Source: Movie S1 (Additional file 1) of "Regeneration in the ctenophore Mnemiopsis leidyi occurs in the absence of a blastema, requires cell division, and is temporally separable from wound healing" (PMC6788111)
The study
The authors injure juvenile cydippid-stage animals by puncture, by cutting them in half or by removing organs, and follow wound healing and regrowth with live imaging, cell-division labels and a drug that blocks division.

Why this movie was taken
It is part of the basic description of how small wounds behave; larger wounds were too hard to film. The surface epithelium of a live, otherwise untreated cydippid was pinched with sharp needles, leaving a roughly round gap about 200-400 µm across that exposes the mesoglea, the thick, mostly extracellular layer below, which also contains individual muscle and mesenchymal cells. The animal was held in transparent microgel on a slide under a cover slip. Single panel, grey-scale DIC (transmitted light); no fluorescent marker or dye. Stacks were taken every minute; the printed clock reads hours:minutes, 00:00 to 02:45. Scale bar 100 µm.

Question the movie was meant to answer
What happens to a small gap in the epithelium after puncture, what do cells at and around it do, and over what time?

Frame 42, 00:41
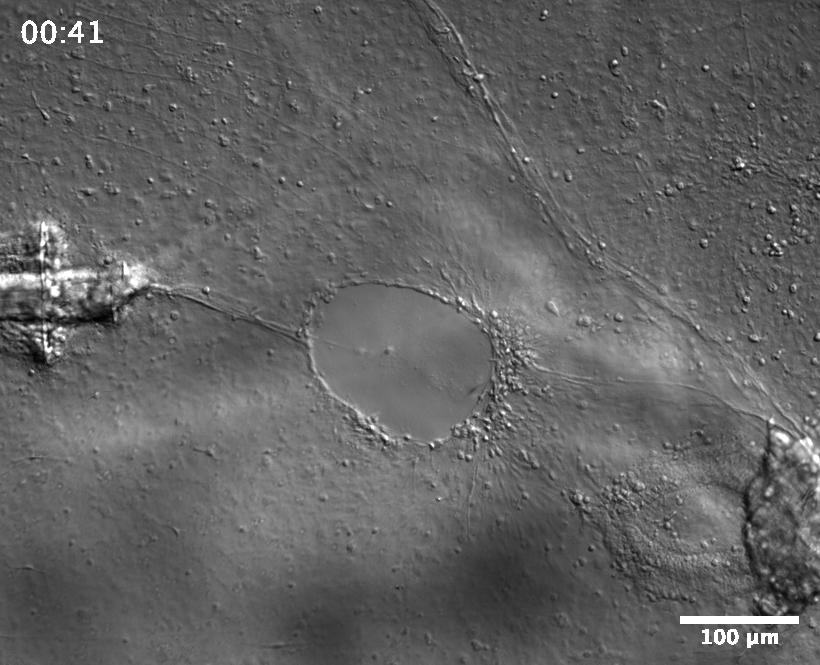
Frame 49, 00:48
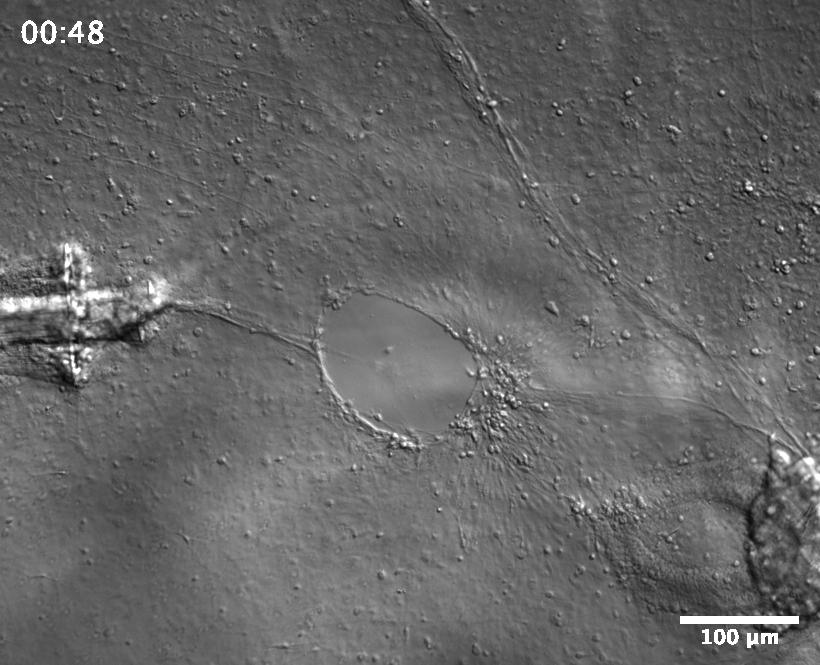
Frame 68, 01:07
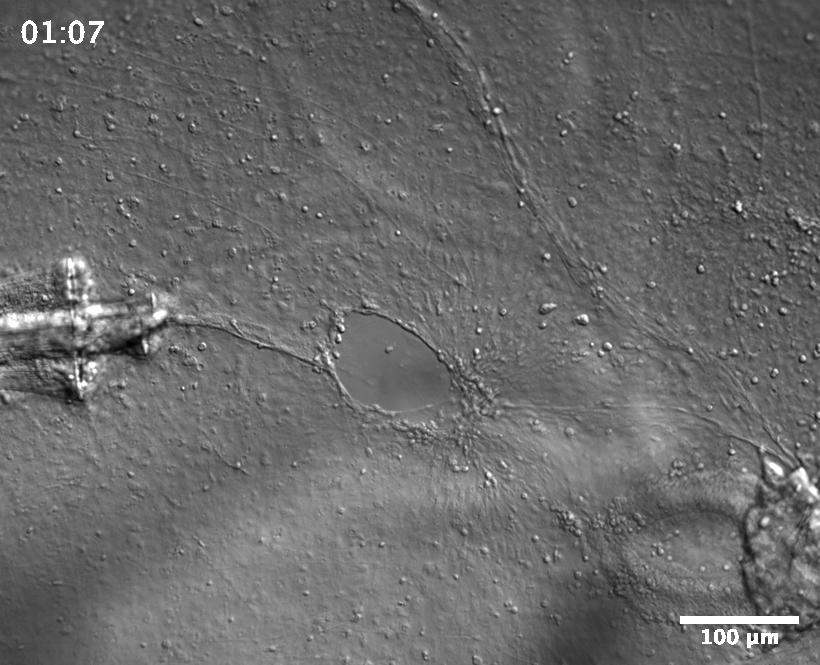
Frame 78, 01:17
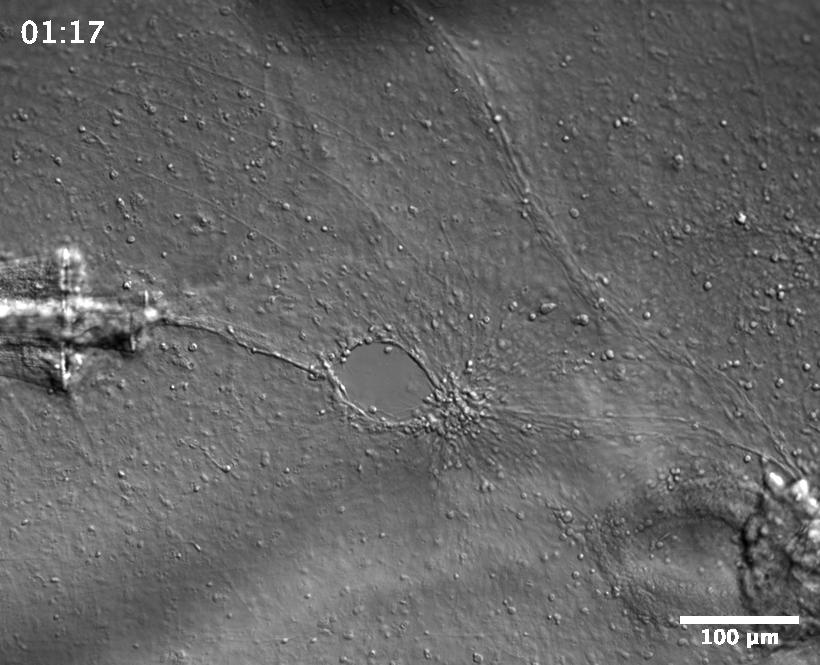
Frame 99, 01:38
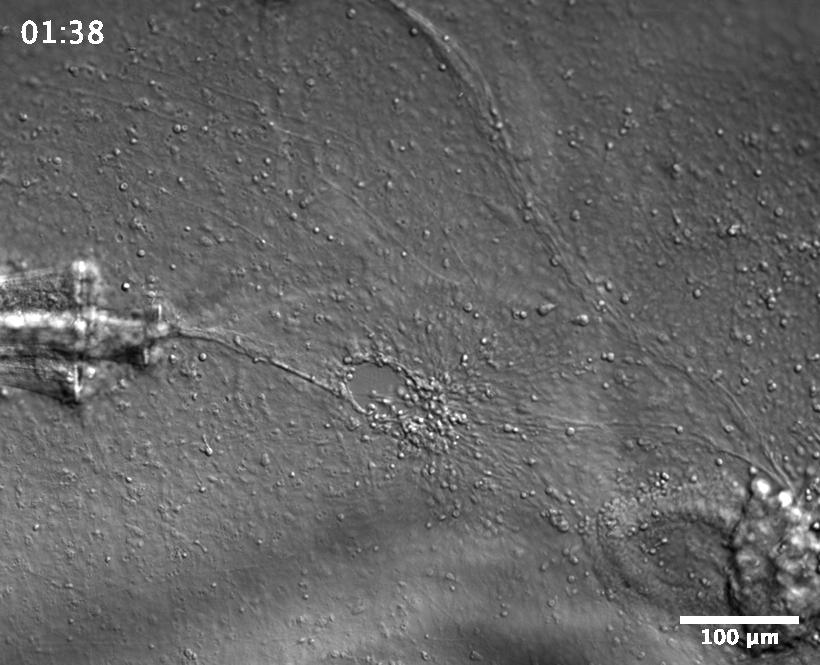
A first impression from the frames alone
Rounded cells collect into a one-sided rosette at the focus of radiating lines. Frames: rounded cells thicken on the apical organ side from about 00:41, loosen at 00:48, compact into a rosette by 01:17 with fine lines fanning far into the sheet, and remain the core of the final heap. The comb row-side rim stays thin. Inference: one corner may act as a mechanical anchor, or as a signal source that attracts mesogleal cells. Crowding by a shrinking perimeter would not by itself choose one side. Possible biases are the apical organ strand, neighbouring damaged tissue, or epithelial cells being squeezed out.

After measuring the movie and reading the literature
Wound's cell heap gathers off-centre, drawing tissue in
In one comb jelly wound, rounded cells that were already more crowded on the side facing the sense organ were packed into an off-centre knot while the nearby skin stretched toward it; whether extra cells also arrived could not be settled.

What cannot be decided comes first. This is one wound in one animal, in DIC, without labels; which cells pull, and whether new cells arrive, are untested.

A punctured comb jelly closes a hole in its skin in about two hours. The first reader saw rounded cells collecting on the margin facing the apical sense organ, with fine lines fanning out, and proposed an anchor or an attracting signal.

The structure is real. In 6 of 6 frames tested from 38 to 99, line directions point to a focus inside the heap rather than the wound centre. Scores are 0.14-0.24, against at most 0.11 for hundreds of foci elsewhere, although the best focus was chosen by scanning. The lines run right, up and down from the heap until frame 92, so they are not just the strand to the organ.

The history differs from the first reading. About 47 of 95 rim spots already lie in two organ-side octants in the first five frames, and that side's share does not rise afterwards at any of three thresholds. Absolute counts are less clear. Between frames 11-18 and 47-52 they rose in the organ quadrant (50 to 87 at the middle threshold) and around the whole rim (64 to 134). Focus change or arriving cells could explain that. What is not seen is selective build-up on the organ side.

Tissue strain is uneven. Of 237 spots, 57 could be followed through frames 30-78. Organ-side tissue (11 spots) lengthened 1.49-fold toward the heap and narrowed to 0.59. Comb-row-side tissue (9 spots) barely changed; lower-left tissue (10 spots) was intermediate. Spot distances shrank 35% at the lower right, but also 43% at the lower left, so shortening is not confined to the heap. The upper sheet, which moved most, has no tracked spots. I infer that the fan is skin strained by uneven closure.

A fixed anchor on the organ side is not supported: both margins advanced by 13-14% along the comb-row-to-organ line, and the heap ends near the original midpoint, by hand-read points. The open gap itself shifted toward the comb row. A second wound has clumps on all sides. Early stretching of the animal stopped while the fan strengthened, but may have set the starting shape.

The paper describes cells joining the rim and filopodial closure; Fig. 2C-E shows the heap without comment. The nearest known result is the rosette left by purse-string closure in Clytia. What remains new is an off-centre heap with uneven sheet strain, in one wound. Punctures at varied positions, labelled mesogleal cells and laser cuts would decide.

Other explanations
1. Arrival of mesogleal cells, either all round the rim or with preference for this side (about 20%; selective attraction alone about 10%). For: rim spots rose at all 3 thresholds between frames 11-18 and 47-52; the paper reports deep cells joining edges, and some Fig. 2B arrows lie near this side. Against selective attraction: the organ side's share did not rise; the second wound is not organ-sided.
2. Organ side as a fixed anchor (about 5%). Against: in frames 30-78 organ-to-rim went 195 to 223 um and comb-to-rim 134 to 151 um (14% and 13%), with comb-to-organ steady at 523-528 um; the final heap lies 0.47 along that line, wound start 0.45. These are hand-read points. Complication: at frame 78 the open gap sat at 0.37 and the knot at 0.50, so the gap itself shifted toward the comb row.
3. Body deformation under the cover slip (about 10%). For: comb-to-organ grew from 429 to 523 um in frames 2-30. Against: steady while the fan strengthened; lines run in several directions.
4. Extruded cells or debris (about 5%): not excluded by DIC.
Why that side starts richer is untested: uneven pinching, neighbouring damage, or normally dense cells near the organ (qualitative).

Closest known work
Nearest: PMC5735930 (opened at passages). Clytia purse-string closure leaves a rosette of wedge-shaped marginal cells, with no shape change seen behind the margin. Same: rosette from a closing margin. Left as new: an off-centre heap of rounded cells and stretching of the sheet behind it, in one ctenophore wound.
PMC6788111 (opened): same movie; reports cells joining the rim and filopodial closure; shows the asymmetry without discussing it in the passages read.
PMC4309897 (opened at passages): keratinocyte gap closure relies on large-scale remodelling of the suspended sheet. Same: strain beyond the rim. Differs: cultured circular gaps, no heap.
PMC8228598 (opened at passages): review repeating the Mnemiopsis migration finding.
PMC10998917 (opened at passages): motile amoebocyte-like and stellate Mnemiopsis cells, possible identity of the rounded cells; not wound closure.
PMC10876535 (opened at passages): injury transcriptome; no comparable imaging found.
PMC4510701 (not opened): gap geometry governs closure.

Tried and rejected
Counts in a 35 um band were repeated at 70 um, three thresholds and background subtraction, because packing pushes cells out of a narrow band; my first reading, that counts show no arrival, was too strong and is withdrawn in favour of the share of rim spots. Dense flow gave stray back-traces, so strain uses tracked spots. Wound areas after about frame 95 are unreliable and unused. Organ motion as cause of the fan was tested and not supported for frames 30-78. Not run: focus-matched spot counts, a line-focus score for the second wound, strain in the upper sheet. Neighbouring damage as cause of the bias was neither shown nor excluded.

